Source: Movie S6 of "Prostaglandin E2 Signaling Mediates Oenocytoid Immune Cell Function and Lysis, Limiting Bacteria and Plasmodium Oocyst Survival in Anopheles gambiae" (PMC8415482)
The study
The authors examine prostaglandin E2 (PGE2), a lipid signalling molecule, and a candidate PGE2 receptor (AgPGE2R) in immune cells (hemocytes) of the malaria mosquito Anopheles gambiae, using PGE2 treatment and RNAi silencing.

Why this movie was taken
It is the control-silenced, PGE2-treated member of a set of four; the others are GFP-silenced with PBS, and PGE2R-silenced with PBS or PGE2. Hemolymph was perfused from female mosquitoes 4 days after injection of GFP dsRNA (the RNAi control), placed on a slide, mixed with PGE2 to a final 2 µM, sealed under a coverslip and filmed live on a Nikon 50i microscope. A title card comes first, then a single panel with one cell, labelled an oenocytoid, a non-phagocytic hemocyte type. The view looks like transmitted light; no fluorescent marker is described. Playback is accelerated; a printed clock at lower left reads 00:10:26.20 at the end (apparently about 10 min). Scale bar 10 µm.

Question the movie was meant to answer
Does the appearance of an oenocytoid from a control-silenced mosquito change over time after PGE2 is added, and if so how and when?

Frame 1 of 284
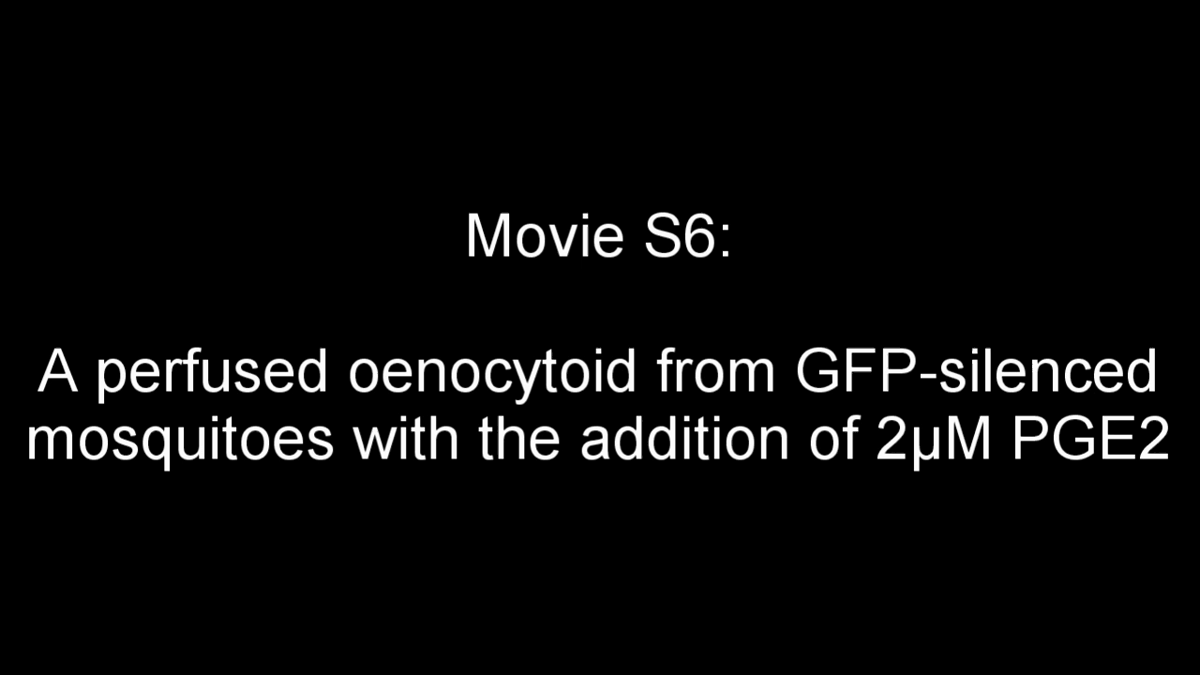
The system is a single oenocytoid, one of the hemocytes that circulate in the hemolymph of a female *Anopheles gambiae*. Oenocytoids do not engulf microbes. In many insects they make and store prophenoloxidases, the enzyme precursors that drive melanization once they are released and activated by serine proteases. These enzymes generally lack a secretion signal, so the cell is thought to release them largely by rupturing. In the moth *Spodoptera exigua*, PGE2 triggers this lysis through a G protein-coupled receptor, and in *Anopheles* PGE2 is known to attract hemocytes to the midgut after bacterial contact.

The experiment asks whether PGE2 acts on the mosquito cell in the same way. Mosquitoes have no GFP gene, so GFP dsRNA engages the RNAi machinery but should leave AgPGE2R intact, and the cell should still be able to sense 2 µM PGE2. If it responds, swelling, blebbing, loss of internal contrast or rupture are plausible signs. Handling and confinement under a coverslip could also damage it, which is why the PBS and receptor-silenced movies matter.

This frame shows only the title card, which names the cell and treatment. The oenocytoid's starting state, and any response, cannot be judged yet.

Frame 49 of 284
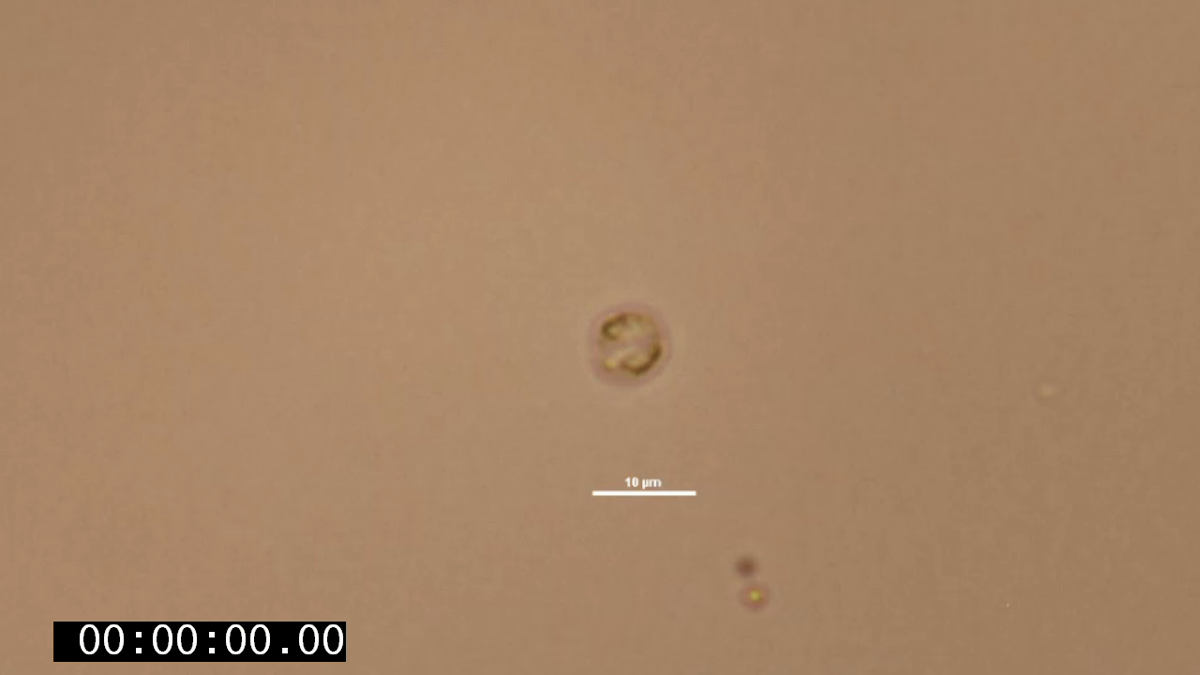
At the start of the clock, the oenocytoid is an intact, rounded cell that still holds its contents. It measures roughly 6 µm across its dense interior, or nearly 8 µm with the faint surrounding rim, and it has no blebs, ruptured border or spilled material. It has not spread on the glass or put out filopodia, which fits an oenocytoid; granulocytes, the phagocytic hemocytes, usually attach and spread.

Strongly refractile material curves around a paler centre. This is probably packed cytoplasm around a nucleus or vacuole, but nothing here is labelled, and prophenoloxidase itself cannot be seen. The rim could be thin peripheral cytoplasm or partly an optical halo.

This is the baseline for later comparison, though not strictly an unstimulated one: PGE2 was mixed in before the coverslip was sealed, so receptor signalling may already have begun. Loss of the refractile interior, or a change in the cell border, would be the clearest sign of a response.

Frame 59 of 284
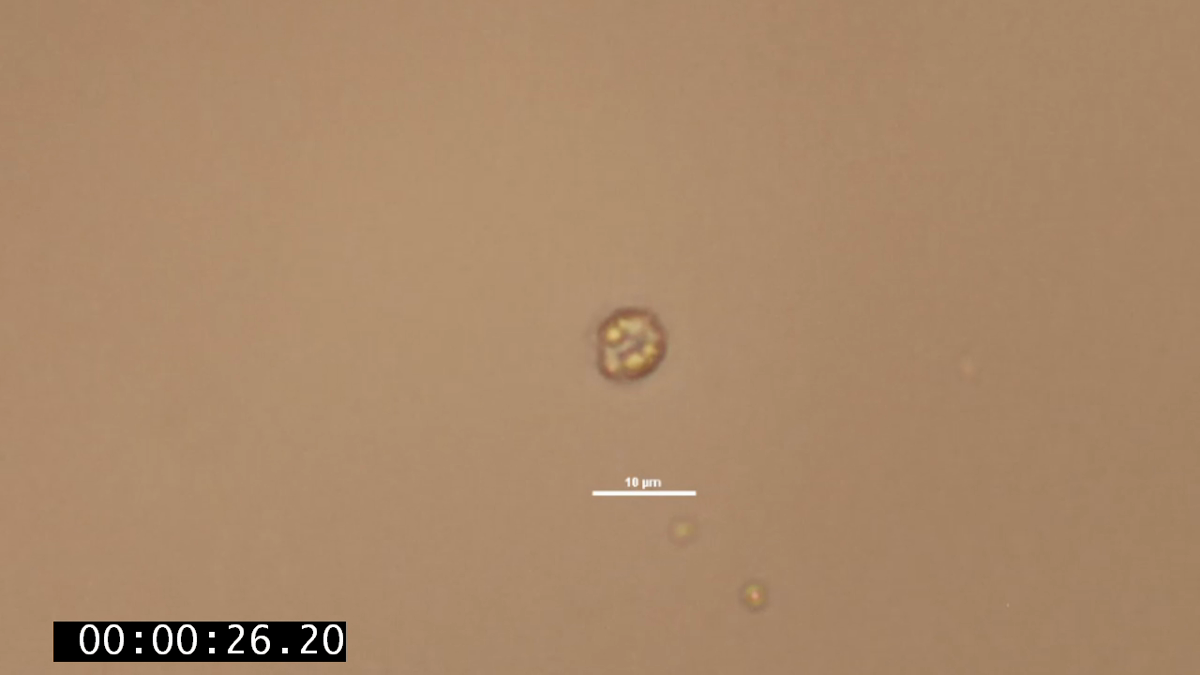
The oenocytoid remains intact through the first 26 seconds and shows no clear response to PGE2 yet. Its altered look came within the first 5 seconds, when the small particle nearby also changed contrast, so refocusing is the likeliest cause rather than swelling or a rearranged cytoplasm. From then on its border and contents are nearly constant.

This view is the better baseline, because the wide pale rim and the curved dense material at the very start were largely focus effects. The cell is about 7.5 to 8 µm across, bounded by a continuous dark edge, with several refractile inclusions around a duller centre. These may be granules, vesicles or lipid droplets; the contrast cannot identify them.

One side is slightly flattened, with a very faint fringe just outside it toward the end. That could be an early membrane bulge, but it is too weak to call a bleb. If PGE2 signalling is under way, it has not yet visibly compromised the membrane.

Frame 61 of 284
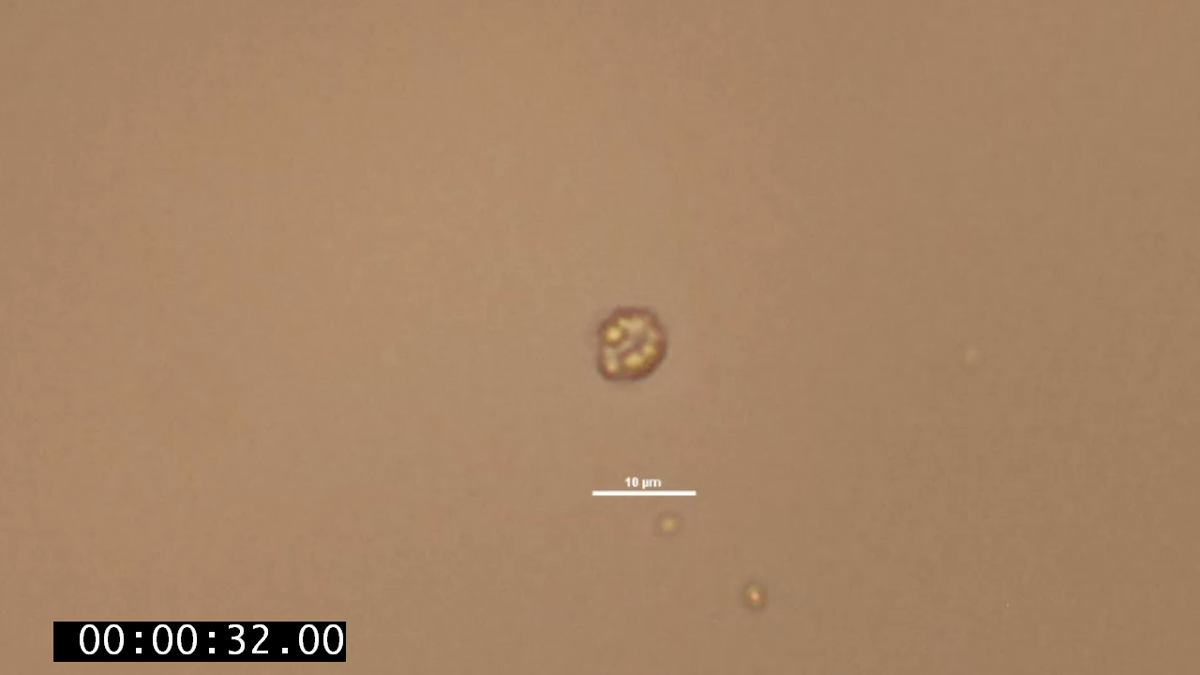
The oenocytoid holds steady from 26 to 32 seconds, with no visible response to PGE2. It stays about 7.5 to 8 µm across, its dark border is unbroken, and its refractile inclusions keep the same arrangement. The faint fringe beside the flattened side is no longer distinct, which weakens my earlier suggestion of an early membrane bulge; a focus fluctuation is more likely.

The cell also keeps its position while one small particle nearby drifts about 1.5 µm, so the fluid is still free to move, and the cell has probably settled on or weakly stuck to the glass without spreading. Steady size and retained contents argue against gross swelling or rupture so far. They do not rule out receptor signalling, because second-messenger changes such as calcium or cAMP would be invisible without a reporter, and any lysis could follow minutes later.

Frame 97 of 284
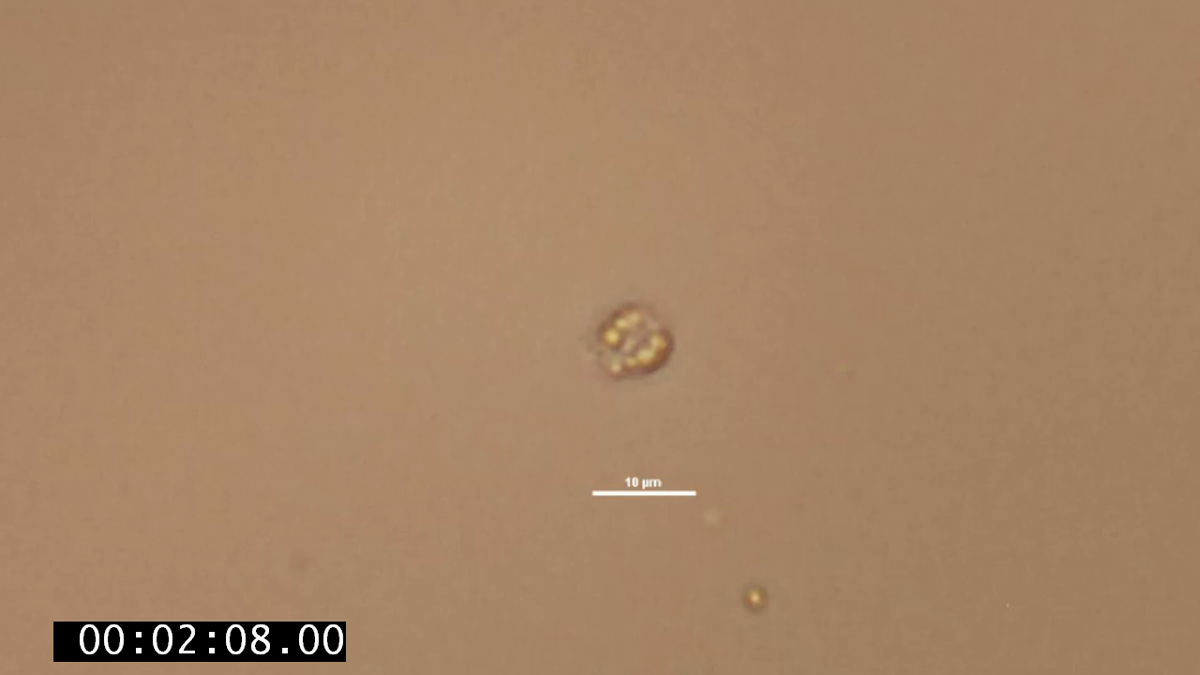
The oenocytoid begins to lose its compact form, the first sign of a possible PGE2 response. By about 0:40 the flattened side is already slightly notched, and by 0:53 to 1:04 its border has paled and a small lobe stands out at the lower end. By 2:08 the dark border there is faint and ragged, with fine material just outside it. The upper far shoulder thins over the same period, while the lower far border stays thick. So the change is not confined to one weak spot.

From about 1 minute the interior also pales towards the surrounding fluid, and the inclusions begin to stand out as separate beads. A stationary particle nearby keeps its contrast, so refocusing alone is an unlikely cause. Loss of soluble cytoplasm through a weakened membrane would explain a thinner border and a paler centre together; small blebs, where membrane lifts from a weakened actin cortex, may form the lobe.

The cell keeps most of its inclusions and a span near 8 µm, so it has not burst. Calcium or cAMP signalling downstream of the receptor could drive this, but that is a guess, and handling damage remains possible.

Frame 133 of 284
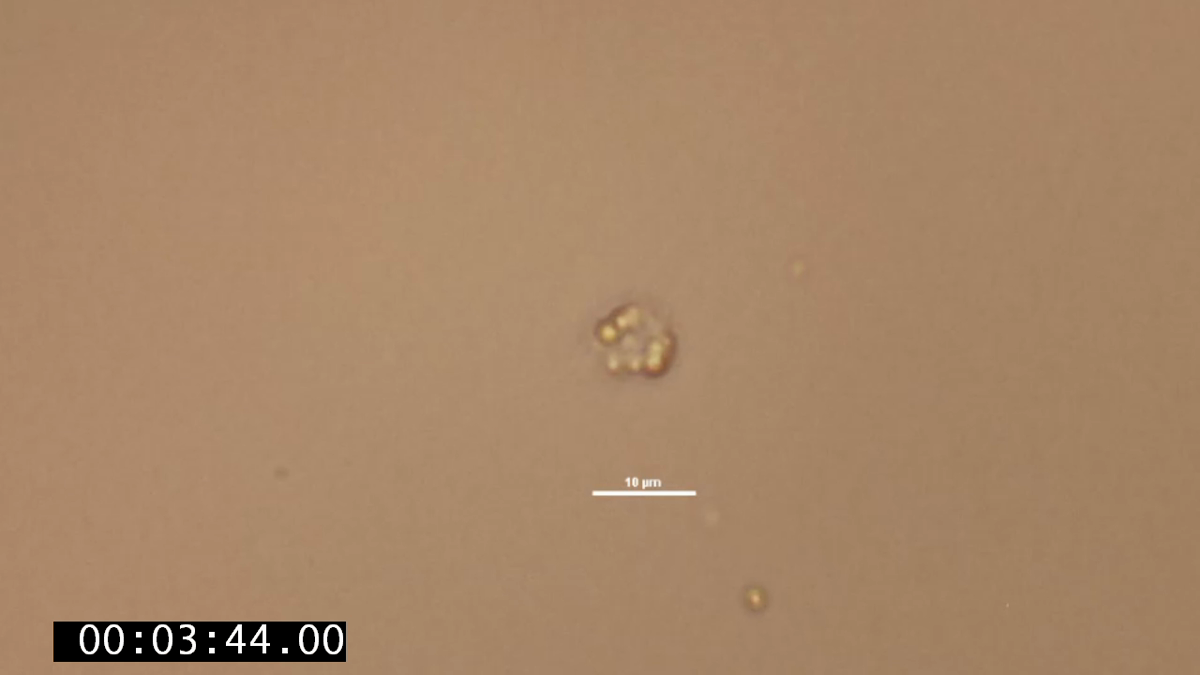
The oenocytoid goes on losing internal contrast and the integrity of its outline, which fits a gradual leak better than an explosive burst. From 2:08 to 3:44 the paling, already under way, spreads until much of the interior is nearly as pale as the surrounding fluid. The refractile inclusions are left as separate beads around the periphery. The border, already ragged on the flattened side, now has a clear gap there, and the upper far shoulder, already thinning, is reduced to a faint line; only the lower far side stays thick.

The inclusions also move apart: the largest bead on the flattened side and the far cluster separate from about 4 to 5 µm. So material that once lay close together no longer does, as expected if the cytoplasm between them thins or is lost. The stationary particle looks much the same at both ends, so focus alone is unlikely to explain this.

The cell's outer span stays near 8 µm, arguing against gross swelling or marked spreading. A leak like this could release prophenoloxidase, but no released protein is visible here. Fine material outside the flattened side comes and goes, so it is not firm evidence of discharge. PGE2-triggered lysis is now more plausible, though handling damage is not excluded.

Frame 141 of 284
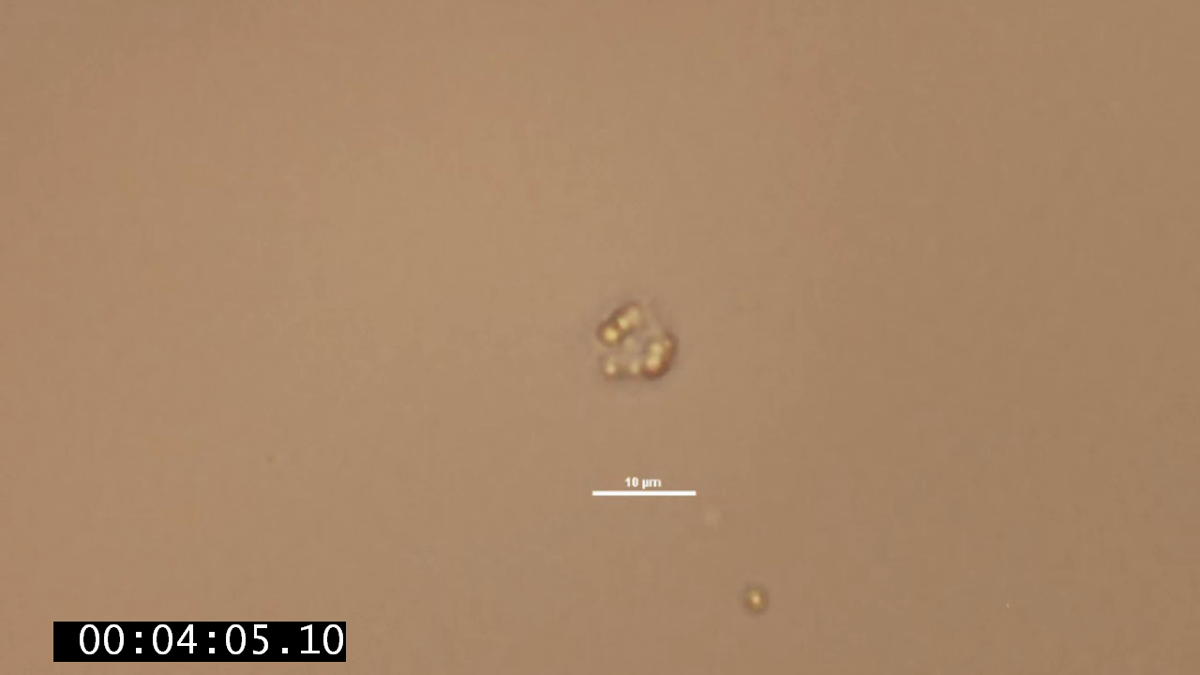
The oenocytoid does not visibly change over these 21 seconds, so the loss of interior and border is levelling off. Its inclusions keep the arrangement they had already reached: a short diagonal row on the upper side, a thick cluster on the lower far side and two small beads below. The upper far shoulder is still crossed only by a thin, faint line, and the flattened side still has its gap.

The span stays near 8 µm and the beads keep their spacing, although little visible cytoplasm remains between them. Probably residual membrane, cortex or adhesion to the glass holds them in place. The stationary particle keeps its contrast, so focus is not hiding a change. A slowing of this kind fits either a leak that has run its course or one that has sealed, and the images cannot tell these apart. A fine particle outside drifts toward the cell, so it is not discharged material, and no release is directly visible.

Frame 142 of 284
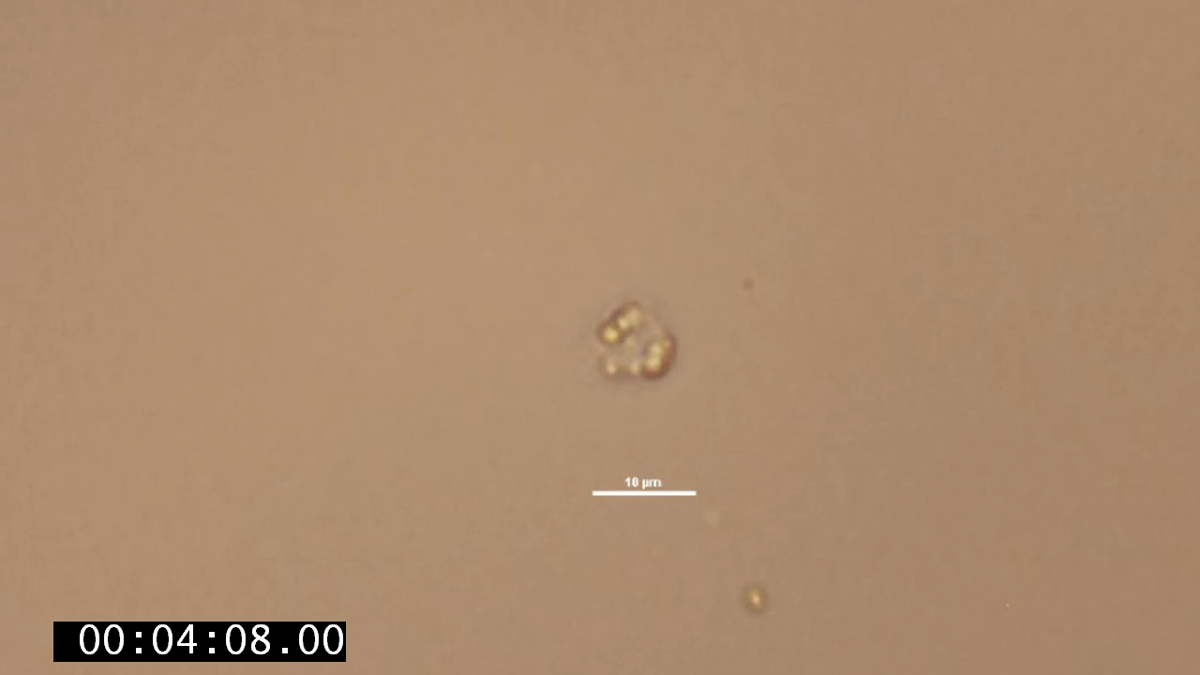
The oenocytoid does not visibly change in these 3 seconds. Its inclusions stay in the same groups: a short row on the upper side, a cluster on the far side and a few below. Its span remains near 8 µm, so the remnants are still held together, probably by residual cortex or adhesion to the glass.

A thin border shows a little more clearly across the upper far shoulder, and the gap on the flattened side looks less stark. The whole field is slightly brighter and the stationary particle also changes contrast, so lighting or a small focus shift is likelier than membrane resealing. The faint line does suggest that membrane or cortex still links the groups, so the cell has not come apart even though it looks largely emptied.

The speck now roughly 12 µm from the cell's centre lies where the fine particle drifting in from outside was seen moments before. It is probably that particle, and it gives no evidence of discharge.

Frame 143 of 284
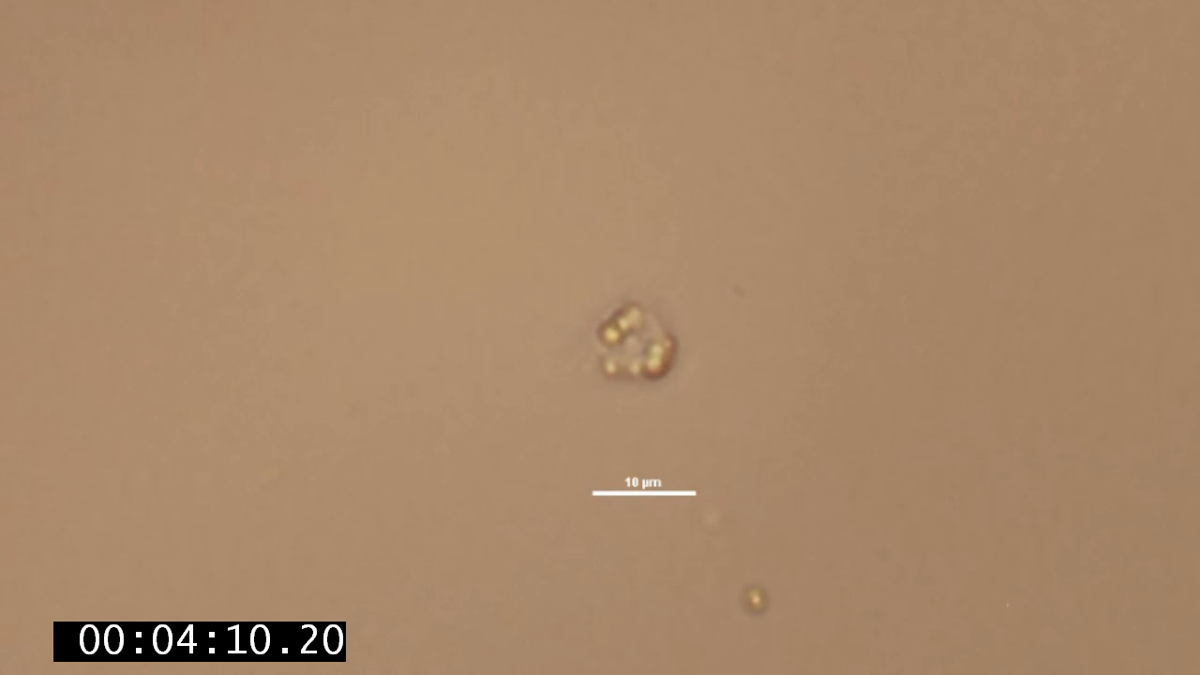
The oenocytoid does not visibly change over these 2 seconds. Its inclusions keep the same groups, its span stays near 8 µm, and the gap on the flattened side is no wider. Whatever is weakening the cell therefore acts over tens of seconds to minutes, with no sudden collapse here.

The thin border across the upper far shoulder is still present, so it was not a one-frame flicker. Membrane or cortex probably still joins the groups, which would explain why the inclusions stay in place instead of scattering by Brownian motion. The pale centre fits lost or diluted cytoplasm, but does not prove that the membrane is open.

The fine speck has moved about 1 µm, slightly toward the cell, and faded, as expected of a free particle drifting out of focus. It gives no evidence of discharge.

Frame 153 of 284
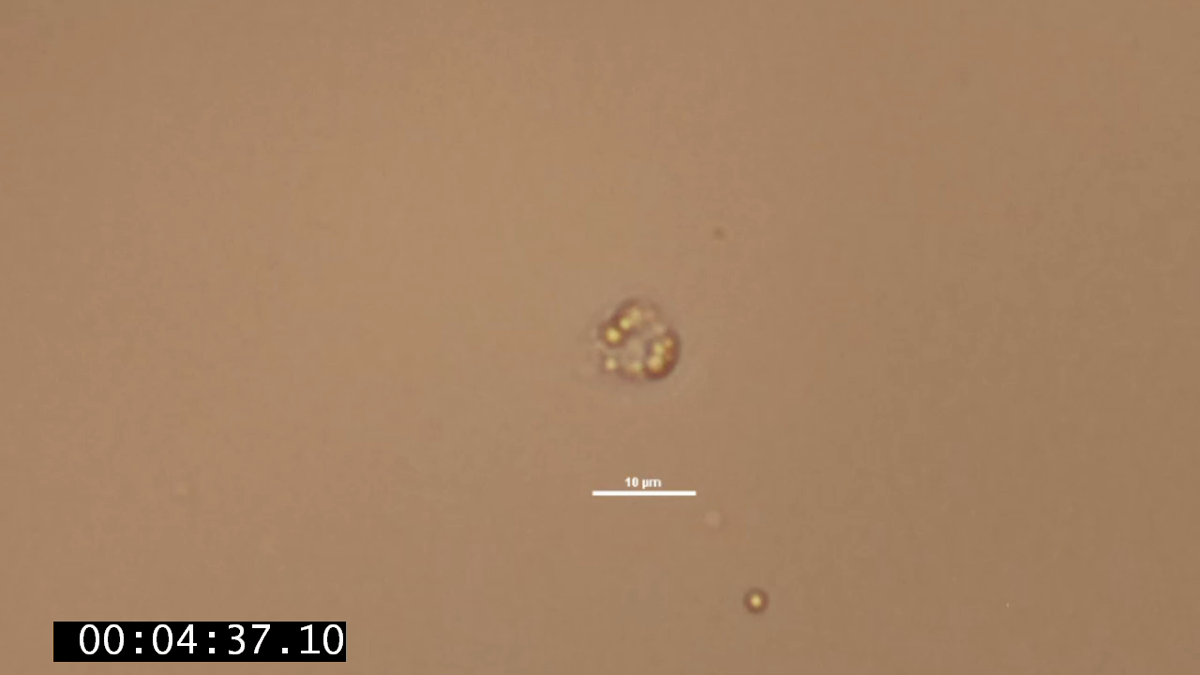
The oenocytoid holds together through these 27 seconds, with no rupture and no further separation of its contents. Its upper far shoulder again has a nearly continuous curved border, with small inclusions beneath it, and its span is about 8 µm. This clearer view arrives by 4:24, just as the stationary particle sharpens, so refocusing explains it better than membrane repair. It also shows that the outline is more complete than the blurred views suggested.

The focus now resembles that of the first seconds, yet the interior has lost more than half of the contrast it had then. That makes the paling a real change in the cell, not a focus effect. The flattened side also remains weak, with a broken border and faint material just outside. Together these fit a leak that has removed soluble cytoplasm, while residual cortex probably anchors the remaining inclusions. PGE2-driven lysis remains possible but unproven. A speck drifting away from the cell first appears about 40 µm off, with no path linking it to the cell, so it is not evidence of release.

